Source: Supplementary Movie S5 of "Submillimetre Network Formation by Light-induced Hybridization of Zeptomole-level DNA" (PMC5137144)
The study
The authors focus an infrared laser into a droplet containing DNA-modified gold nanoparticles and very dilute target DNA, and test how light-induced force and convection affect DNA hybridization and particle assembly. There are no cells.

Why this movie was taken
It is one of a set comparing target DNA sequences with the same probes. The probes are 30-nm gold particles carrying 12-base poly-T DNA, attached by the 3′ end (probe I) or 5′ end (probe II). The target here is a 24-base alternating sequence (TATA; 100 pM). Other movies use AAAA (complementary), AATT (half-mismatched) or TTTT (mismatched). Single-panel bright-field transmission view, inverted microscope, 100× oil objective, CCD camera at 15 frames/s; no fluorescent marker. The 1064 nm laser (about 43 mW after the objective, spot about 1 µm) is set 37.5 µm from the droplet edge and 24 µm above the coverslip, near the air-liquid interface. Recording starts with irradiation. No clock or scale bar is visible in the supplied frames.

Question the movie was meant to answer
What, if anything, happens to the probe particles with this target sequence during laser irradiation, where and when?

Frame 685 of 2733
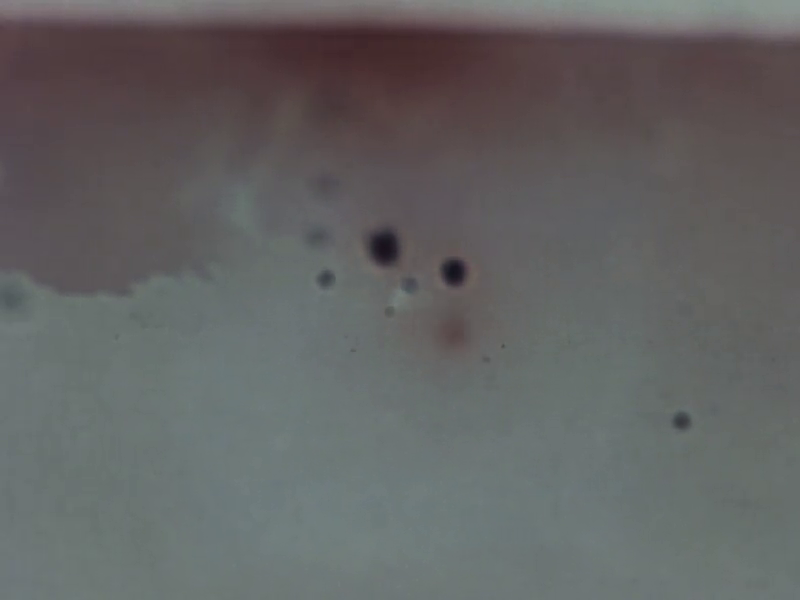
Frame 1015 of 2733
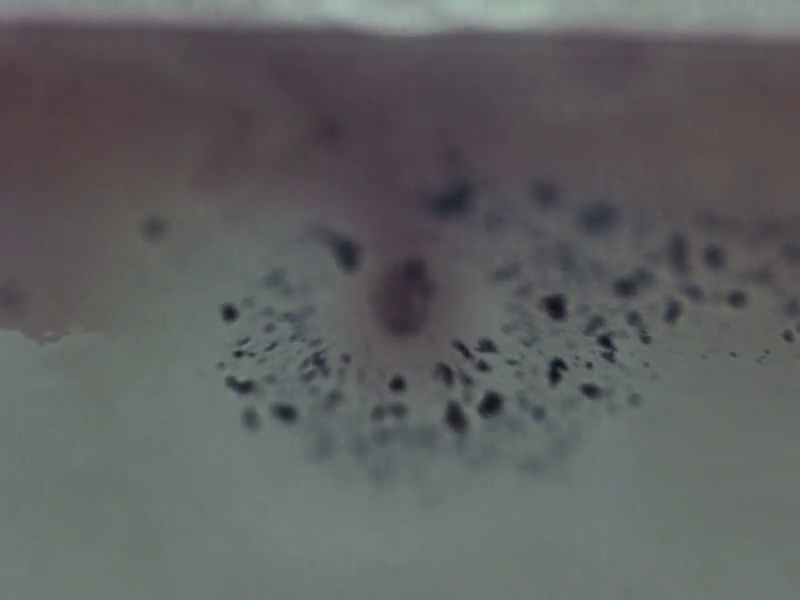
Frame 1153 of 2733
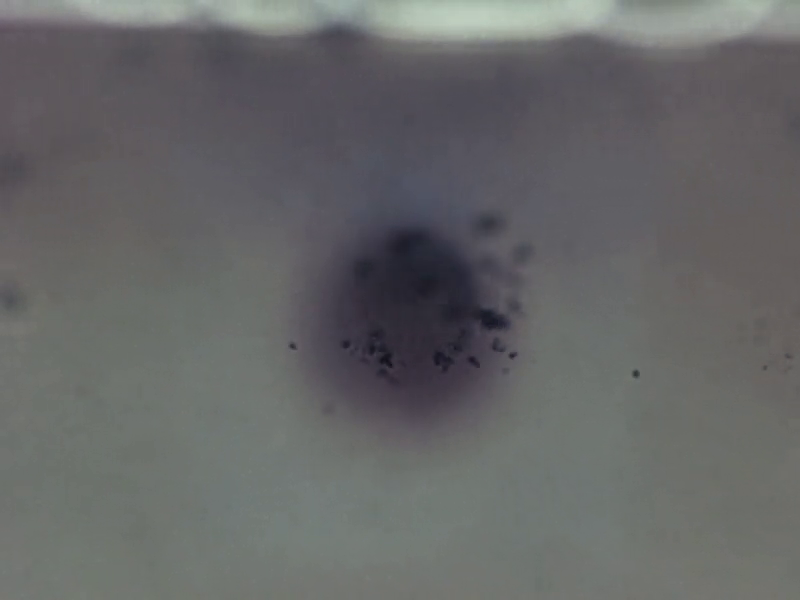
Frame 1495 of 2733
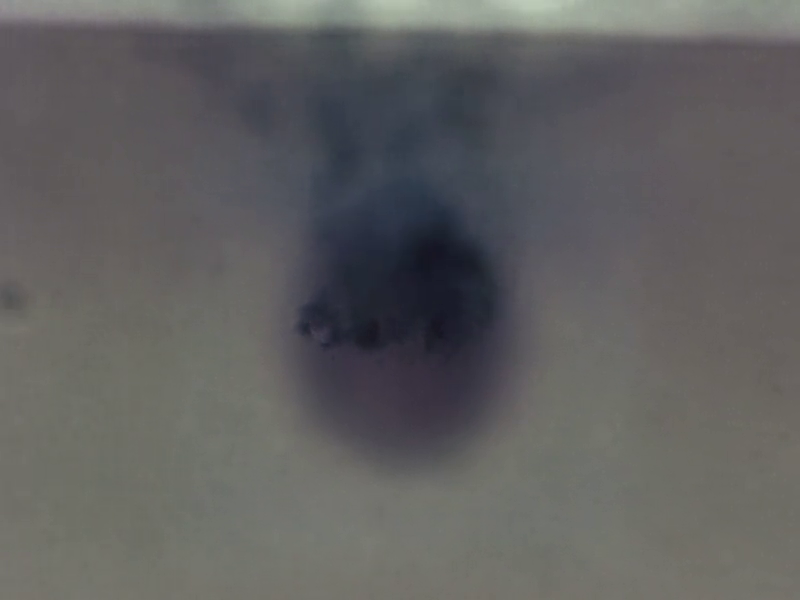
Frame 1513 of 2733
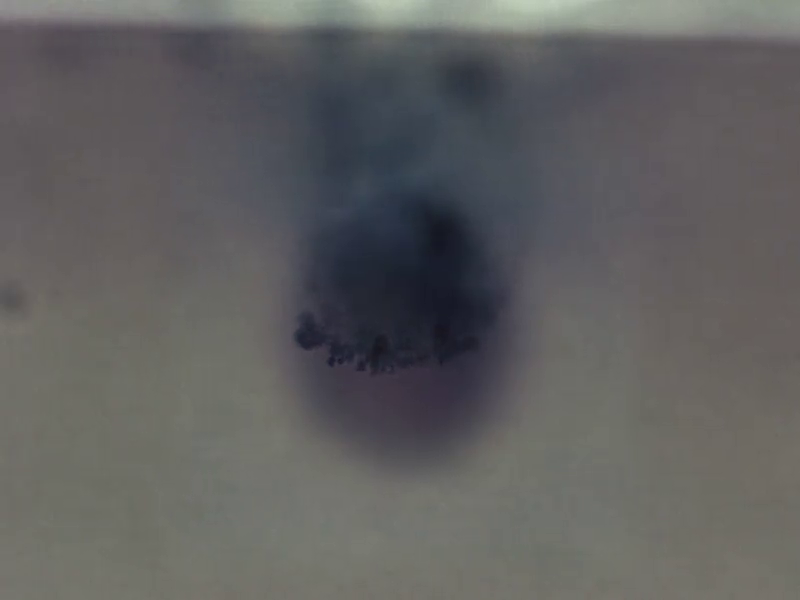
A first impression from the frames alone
Assembly with the alternating target is long delayed, then runs away; delay and final yield look separable. Seen: for about a minute only a few round bodies and haze are present; at 62 s dozens of small bodies surround the focus, at 68 s the ring is tens of micrometres wide, and by 77 s one dense mass remains. From my notes on the companion movies: onset is about 3 s (complementary), 10 s (half-mismatched), 65 s (this target) and 128 s (mismatched), yet this core ends nearly as dense as the complementary one. Known: T12 on an alternating A/T strand forms isolated A-T pairs flanked by T-T mismatches, so strong hybridization is not expected. Inference: sequence may control mainly the waiting time to cross a heating and convection threshold, after which feedback fixes the yield. A readout at one time could then greatly over- or understate sequence discrimination.

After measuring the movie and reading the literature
Late but strong particle clumping under laser
In the single movie with the alternating DNA target, gold particles sat almost idle under the laser for about a minute and then clumped within seconds into a network that came within about a factor of two of the better-matched targets at equal time after the start; with one droplet per sequence, why it started late is untested.

The test that matters cannot be run: there is one droplet per target, and no no-target laser movie. What follows describes four droplets.

With the alternating target (TATA), the laser holds only a few dark bodies and haze for a minute. Near 62 s particles multiply below the focus; the core passes OD 0.2 at 66.3 s and 80% of its rise at 70 s. The gold-rich droplet edge, which had darkened until then, clears at the same time. No splice was found. The observation is real. Abrupt onset with edge clearing also occurs in two of three companion movies, at 3.3 s (AAAA) and 10.3 s (AATT). TTTT changes only at 119-135 s, depending on criterion, and weakly.

The claim that feedback then fixes the yield fails as stated. At 150 s dark network covers 31, 26, 15 and 0.4% of the field (AAAA, AATT, TATA, TTTT), in order of onset in all four. Counting from onset, TATA comes within about a factor of two of the other two: 4.9% against 9.3 and 8.1% at +15 s, 14.6% against 17.4 and 12.1% at +80 s. It is the smallest of the three for the first minute, then grows fastest; slopes differ threefold. So time since onset explains much of the size difference, not all, and TTTT does not follow. TTTT's edge gold had already thinned, so lack of gold or lack of binding could explain it.

The paper already proposes the feedback. It shows TATA under the laser only at 30 s (Figs 3c, S1c), half a minute before runaway, and leaves it out of Fig 4. A reader of the figures would not know it later assembles.

Whether sequence sets the delay is untested. For it, onset order matches expected pairing. Against it, without laser at 1 uM TATA and AATT are indistinguishable (Fig S2), yet their onsets here differ sixfold; at 10 nM AATT and TTTT rise together, under a different protocol. S5 alone starts with film patches at the laser site, though these do not look like the trigger. The clip is also a second irradiation. The same group's later paper finds assembly with matched, mismatched or no target in a microparticle system, but none with gold-only probes.

I commit to feedback with a lag (0.65), with sequence as the main cause of this delay at 0.3. What is left as new is small: a measured late onset and a caution about a 30-second readout.

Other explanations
1. Droplet-to-droplet or stochastic variation sets the delay. For: n=1; without laser at 1 uM, TATA and AATT give overlapping spectra and no aggregates after 3 h (Fig S2), yet their laser onsets differ sixfold; AATT and TTTT rise together at 10 nM (Fig 4b; different height and protocol) but are over 100 s apart here; the authors used 10 nM 'to increase reproducibility'. Against: the 4 onsets fall in the order of expected pairing, which would happen by chance in 1 of 24 orders if that order is fixed beforehand. About 0.4.
2. The film in S5 delays flow. For: only S5 has it, at the laser site. Against: central/right film has already changed by 6.7 s and the left patch breaks after runaway starts; TTTT is later with no film. About 0.15.
3. Sequence sets both lag and growth (the paper's reading). For: TTTT weak even after onset; TATA smallest of the three for the first minute after onset. Against: TATA grows fastest over +10 to +80 s; AATT slower than TATA. TTTT is not decisive, as its edge reservoir had thinned before onset (0.60 to 0.78). About 0.3.
4. Display, focus or splice artefact: no repeated frames, background drifts slowly, particles visibly move. Below 0.03.
The rivals overlap and are not exclusive.

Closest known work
Nearest: PMC5137144 (source, opened): same system and stated feedback. Left as new: TATA's late near-complete assembly, measured onsets, and onset-aligned areas.
PMC11877512 (opened; same group): light-induced assembly with matched, mismatched or no target, fluorescence alone separating them. Same: bulk assembly can be a poor guide to hybridization. Differs: polystyrene microparticles in a microwell; AuNP-only probes did not assemble there, which speaks against direct transfer; no onset times in the passages read.
PMC7589520 (passages opened): assembled hot gold drives convection that drags tracers in. Differs: no DNA, 200-nm-radius particles, no lag seen in those passages.
PMC11240255 (passages opened): DNA-coated gold, aggregation as positive and photothermal disassembly as negative feedback. Differs: bulk oscillation.
PMC6783456 (abstract only): lag then autocatalytic aggregation in amyloid; analogue only.

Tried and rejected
- One shared growth curve after onset: rejected; slopes differ threefold and TATA lags early. My first draft overstated this overlap.
- Common final plateau: rejected, area at 150 s falls with later onset.
- Core OD as yield: flattens while the network still grows.
- Onset-criterion dependence: small for three movies, 119-135 s for TTTT.
- Film rupture as immediate trigger: not supported.
- Simple dark-area threshold: not clean.
- Splices: none found.
- Absolute lengths: avoided; scale bars in Fig 3 and Fig S4, read by eye, do not agree well.
- Searches 21-23, 25-27 and 32 found no direct precedent for onset statistics in this kind of assembly.

